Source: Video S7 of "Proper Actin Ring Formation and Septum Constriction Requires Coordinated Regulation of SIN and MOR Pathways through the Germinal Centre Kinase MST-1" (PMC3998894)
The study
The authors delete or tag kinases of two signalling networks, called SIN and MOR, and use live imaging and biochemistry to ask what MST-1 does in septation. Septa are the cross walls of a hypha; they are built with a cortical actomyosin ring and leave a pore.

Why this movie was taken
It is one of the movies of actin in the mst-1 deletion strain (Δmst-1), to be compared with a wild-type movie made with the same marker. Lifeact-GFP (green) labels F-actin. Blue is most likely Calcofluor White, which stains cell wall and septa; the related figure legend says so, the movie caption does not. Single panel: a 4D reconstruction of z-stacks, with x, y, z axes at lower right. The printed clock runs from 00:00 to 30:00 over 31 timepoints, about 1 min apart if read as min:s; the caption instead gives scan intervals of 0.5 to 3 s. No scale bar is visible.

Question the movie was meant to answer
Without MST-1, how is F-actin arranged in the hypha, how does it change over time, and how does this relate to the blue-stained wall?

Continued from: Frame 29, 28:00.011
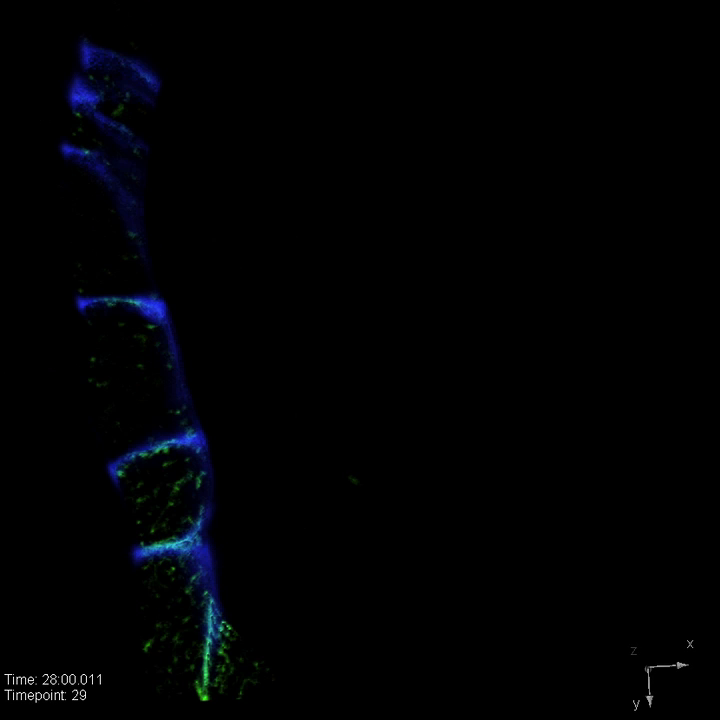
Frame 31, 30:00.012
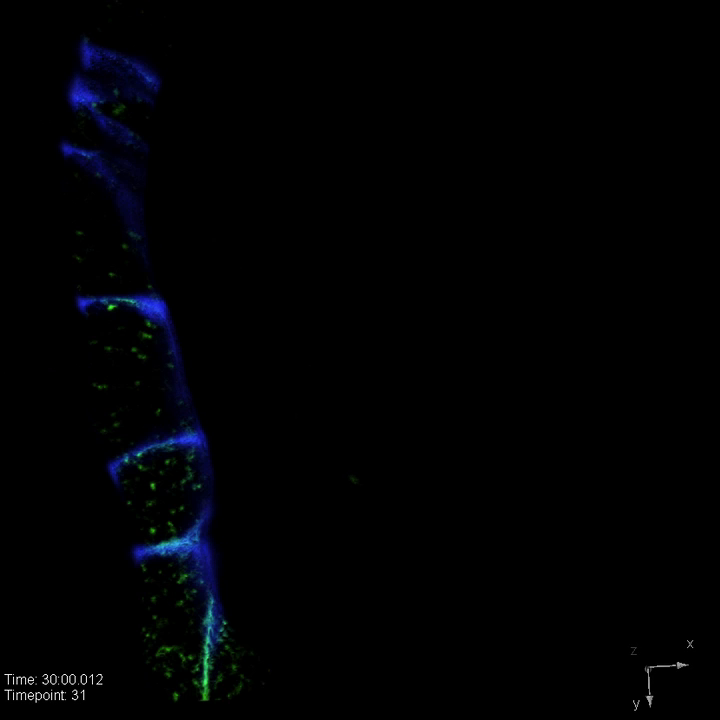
Cortical actin is passing from cables to patches, while the septal bands that remain are those already coupled to wall. Between the second and third sites, short oblique filaments give way within a minute to mostly round, scattered Lifeact spots, probably endocytic patches recycling membrane, plus cable remnants. Beyond the third site spots also dominate, with only a short curved bundle appearing late, so no new transverse band forms.

At the third site, Lifeact becomes a broader, fibrous band almost fully overlapped by Calcofluor. Its side-wall extension shortens to a small fork, and it withdraws from the opposite stained margin, as the first two septa did earlier. That could be the start of ingrowth from one side or loss of actin at that edge. The actin link to the second site is thus weakening, but stained wall still joins them.

The lengthwise cable persists, and only weak actin lines the two older septa. The movie ends with closely spaced, wall-linked septa and no view of a pore. In the companion wild-type movie, a tangle about three hyphal widths long condenses into one transverse band and clears from both sides. The contrast fits MST-1 helping to confine actin to one complete ring rather than being needed for bundling or wall synthesis.

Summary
Septation in *Neurospora* normally condenses a cortical actin tangle into one ring, whose constriction is coupled to wall ingrowth (PMC4011870). In this Δmst-1 hypha, actin condenses repeatedly, but into neighbouring bands joined along one side wall. Closely spaced, oblique stained bands already exist at 00:00. Next to them, separate cables become a first septal band, with Calcofluor at both edges by 02:00. Lifeact, then stain, extends along the side wall to a second anchor (06:00), where a strong cable forms (07:00). A loop there (08:00) loses its far, unstained side by about 10:00. A third site starts near 12:00, becomes a V by 16:00 and zips together by 20:00. A lengthwise cable at an apparent branch base appears near 14:00, is stained from about 15:00 and strengthens to 24:00. Meanwhile the first septum's bright Lifeact shrinks from full width (03:00) to under half (20:00) and about a third (24:00), mostly from one side; the second follows by 22:00. The mesh then breaks down to scattered, probably endocytic, patches (27:00 to 30:00). Myosin and crosslinkers probably drive the bundling, but neither is labelled. A pore is never visible.

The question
The movie answers much of it. Without MST-1, F-actin forms a broad mesh and several neighbouring cables that turn over within minutes (00:00, 04:00), then resolves into tilted or bowed bands linked along one side (08:00, 20:00). Some cables precede visible stain (second site, 07:00 to 08:00). Wall appears where actin cables lay, including lengthwise along one side, and remains as actin thins (20:00, 30:00). Stain in the oldest bands stays nearly constant after the first minutes, so the rise at new sites is not just dye uptake. A helical tangle is itself normal; in the wild-type Lifeact movie, however, one about three hyphal widths long collapses into a single transverse band. Here three linked sites form only about one to two widths apart. Bundling and wall synthesis therefore persist, while confinement to one complete ring appears faulty. The off-centre shortening of actin at the first two septa suggests acentric constriction, as formin shows in companion mutant movies, though edge loss of actin is not excluded. Helical versus separate rings stays unresolved from one viewing angle. The clock is best read as min:s, because companion movies with the same format match their stated intervals. One hypha of each strain limits the conclusion.

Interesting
1. New septal sites arise in sequence along the hypha, each linked to the last along one side wall. An existing cable may seed the next site, or a shared cortical signal may spread. A companion Δmst-1 movie also shows BNI-1 extending from a septum down one side wall before another septum forms further along. In wild type, cables also travel from a forming septum toward the next site (PMC4011870), so the mutant may exaggerate a normal relay. The sequence is clear; causation is a guess. Laser-cutting the side-wall cable while imaging BNI-1 would test it.

2. Stained cables outlast unstained ones: the second site's main cable survives while the loop's far side and the oblique branch vanish. Wall synthesis may anchor actin, or stable actin may simply recruit synthesis for longer. Confidence is moderate, from few cables. Inhibiting chitin or glucan synthases should shorten cable lifetime if the wall anchors actin; a run without Calcofluor would exclude dye effects.

3. Patches flank the second septum as its actin starts to retreat and replace the mesh late. Fimbrin patches also flank wild-type septa during ingrowth (PMC4011870), so this step may be normal. The cable-to-patch change is fairly clear; patch identity is uncertain. Fimbrin or Arp2/3 tags, FM4-64 uptake and CK-666 could test it.

